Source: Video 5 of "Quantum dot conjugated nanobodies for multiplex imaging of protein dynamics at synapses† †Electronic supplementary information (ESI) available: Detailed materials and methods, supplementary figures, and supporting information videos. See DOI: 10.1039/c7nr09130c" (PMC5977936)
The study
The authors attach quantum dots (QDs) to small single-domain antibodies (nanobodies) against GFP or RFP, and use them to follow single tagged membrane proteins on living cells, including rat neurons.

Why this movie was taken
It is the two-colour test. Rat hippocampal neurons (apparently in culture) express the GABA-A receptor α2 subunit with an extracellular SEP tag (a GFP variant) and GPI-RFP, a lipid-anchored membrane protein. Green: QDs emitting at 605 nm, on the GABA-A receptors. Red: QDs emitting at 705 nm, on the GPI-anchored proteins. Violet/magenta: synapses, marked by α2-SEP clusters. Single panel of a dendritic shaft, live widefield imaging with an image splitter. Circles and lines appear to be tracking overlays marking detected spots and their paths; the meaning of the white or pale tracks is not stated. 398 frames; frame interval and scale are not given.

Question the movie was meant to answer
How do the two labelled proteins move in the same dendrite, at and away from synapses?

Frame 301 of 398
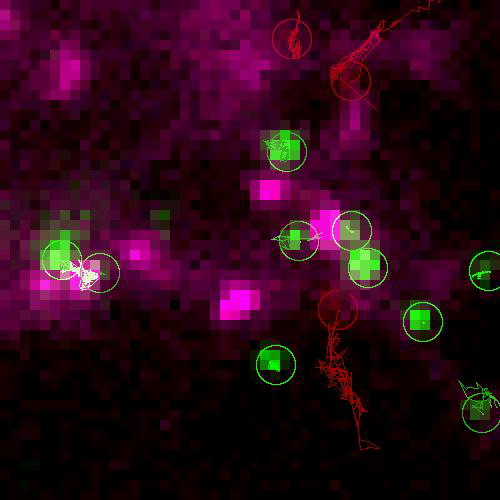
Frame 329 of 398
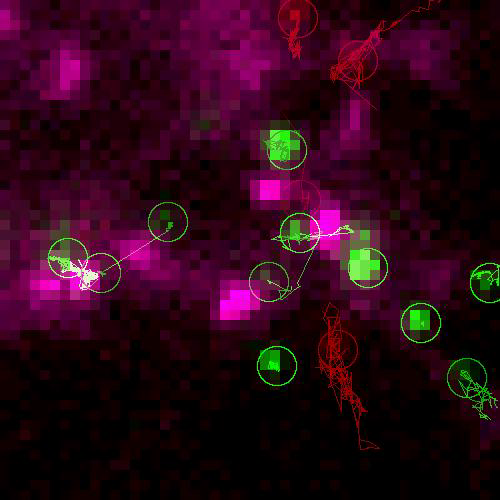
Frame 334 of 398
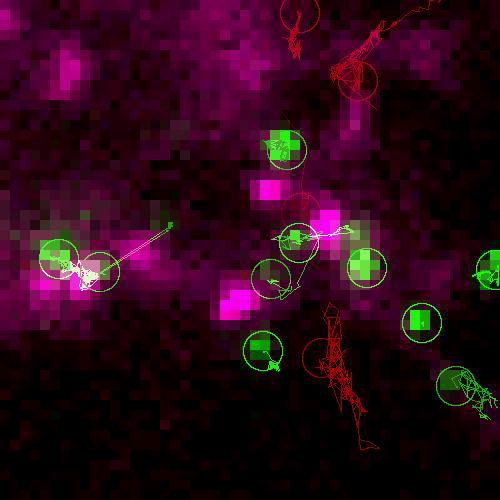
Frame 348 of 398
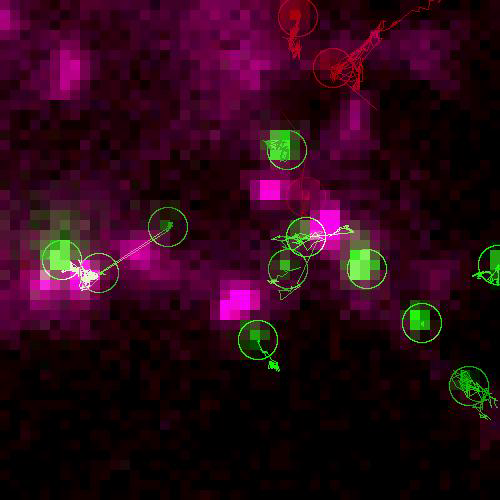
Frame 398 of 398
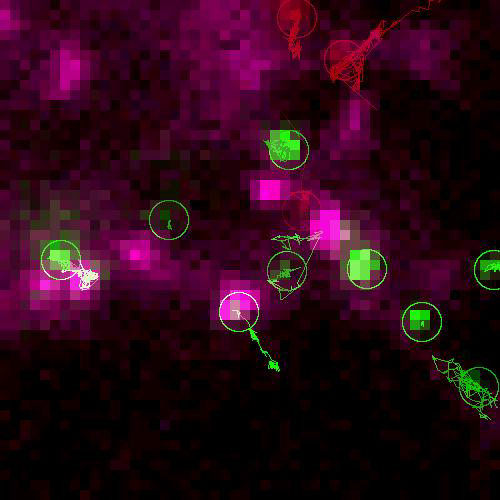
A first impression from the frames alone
A long-confined extrasynaptic α2 receptor is released and travels a nearly straight, stepwise path into the neighbouring inhibitory synapse. Frames: the α2 dot hardly moves until about 331. It then advances in steps (about 332–333, after 343, about 386–388), pauses at the cluster edge for about 36 frames, and lies over the cluster from 388 to the end. Its neighbours stay put and the dot's own signal moves with the track. The path runs almost directly to the cluster with little sideways wandering, unlike the looping paths of the other mobile receptors. Known: α2 receptors can reach synapses by lateral diffusion and be retained by gephyrin. Inference: a local tether or compartment let go, and the receptor then followed a narrow membrane route with a barrier or pause at the synapse edge. Chance diffusion of a single molecule, or transport of an internalised dot, could also give this path.

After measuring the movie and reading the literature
Still receptor loosens, slides to a synapse
One of six nearly still labelled GABA-A receptors in this movie came loose after about 40 seconds and moved along a straight 1.7-micrometre line until it overlapped a receptor cluster marking an inhibitory synapse, most simply by diffusing along a thin strip of membrane.

Some limits come first. This is one event. Whether the receptor was on the surface, on a thin process, tethered, or captured cannot be tested with these files: there is no quencher, membrane image or gephyrin manipulation, and the movie ends 1.2 s after arrival. The synapse layer is static, and the supplement says such images were taken before the movie.

What is seen is solid. A green dot, in an area almost without receptor fluorescence, is held to within 20-33 nm from frame 236 to 331. It then leaves and, by frame 389, lies over the cluster image 1.7 um away, about 7-8 s later if the stated timestep applies. It is the only one of six held dots to do this. Neighbours do not move with it, and the last step passes through intermediate positions even in two dim frames, which argues against a switch between two blinking dots.

The path is strikingly thin: 0.40 um spread along it, 0.04 um across. Free two-dimensional diffusion gave such thin tracks in 1-2 of 100,000 simulations. Artificial dots placed on the real overlay came back nearly round when made round, so the drawing does not create the line. The motion along the line reverses and its squared displacement grows nearly in proportion to time. That favours one-dimensional diffusion over steady transport.

Several measurements go against the first reading or mine. The 'pause' is slow, jittery creep centred 0.8 um from the cluster. Four of six other tracks are also elongated, though less so. Part of the along-line spread was present while the dot was held and dim. Unbiased one-dimensional diffusion reaches this far in only about 1-15% of simulations, so a bias towards the cluster is not excluded. A retracting fine protrusion with the dot stuck to it would also fit much of the path.

One slice movie has a partly similar track: wandering, then a straight leg to a second cluster. The authors chose it, and it does not begin from immobility.

The paper plots this track in Fig. 5d before its last step, without comment, and Fig. S3 shows many line-like tracks. The nearest opened study, PMC5500312, already reports GABA-A receptors diffusing between inhibitory synapses, faster along dendrites than across them. What is left as new is one clean example of a long-immobile dot departing along a line. It is an attractive illustration of known exchange, not evidence for a new mechanism.

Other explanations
1) Directed surface motion or transport of an internalised dot (about 15%). For: net progress, modest P for unbiased diffusion. Against: reversals, near-linear MSD, mean about 0.2 um/s with stalls; EphB2 surface runs are about 0.1 s at 2.5 um/s. Not excluded.
2) A fine protrusion carrying a stuck dot retracts or bends (about 15%). For: start off the visible dendrite, long hold, near-monotonic approach, intensity change. Against: along-axis frame-to-frame jitter of 87 nm after release against 33-51 nm while held. No membrane channel; not excluded.
3) Free 2-D diffusion (<1%): aspect 9.8, P about 1e-5.
4) Hand-off between two blinking dots: about 3% for the path, about 8% for the last 0.4 um only. Intermediate positions in dim frames argue against it.
5) Drift or overlay artefact (about 1%): static neighbours and the synthetic control argue against it.
6) Independently of these, the dot may only overlap the cluster in projection: the synapse image is static, and the SI says such images precede the QD movie. Entry into a synapse is therefore not proven.

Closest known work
Nearest, opened (passages): PMC5500312. QD-tracked GABA-A receptors move between inhibitory synapses 2-4 um apart in about 15% of 179 synaptic trajectories, within sub-second to seconds, with longitudinal diffusion faster than transverse because dendrites are narrow. Same: receptor family, method, distance, anisotropy. Left as new here: one example in which a long-immobile dot off the visible dendrite departs along a very thin line to a cluster.
PMC6297241 (opened, passages): directed surface motion of EphB2 between synapses; cites microtubule-dependent GABA-A motion in growth cones (original not opened). Differs in receptor, speed, duration.
PMC10312064 (opened, passages): nanobody-QD tracking of NMDA receptors, synaptic against extrasynaptic.
PMC4411296 (search opening only): radixin anchors extrasynaptic alpha5 receptors and regulates exchange.
PMC5780843 (search opening only): gephyrin phosphorylation and GABA-A diffusion.

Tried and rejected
Drift. Overlay as the source of the line (synthetic dots). Two-dot hand-off for the whole path. Free 2-D diffusion. 'Unlike all other paths' (4 of 6 others elongated). 'Pause at the edge' as a true stop. Accelerating, directed motion (near-linear along-path MSD) - not supported, but not excluded. Comparison tracks in a check that jumped to neighbouring dots were discarded and redone in a check.

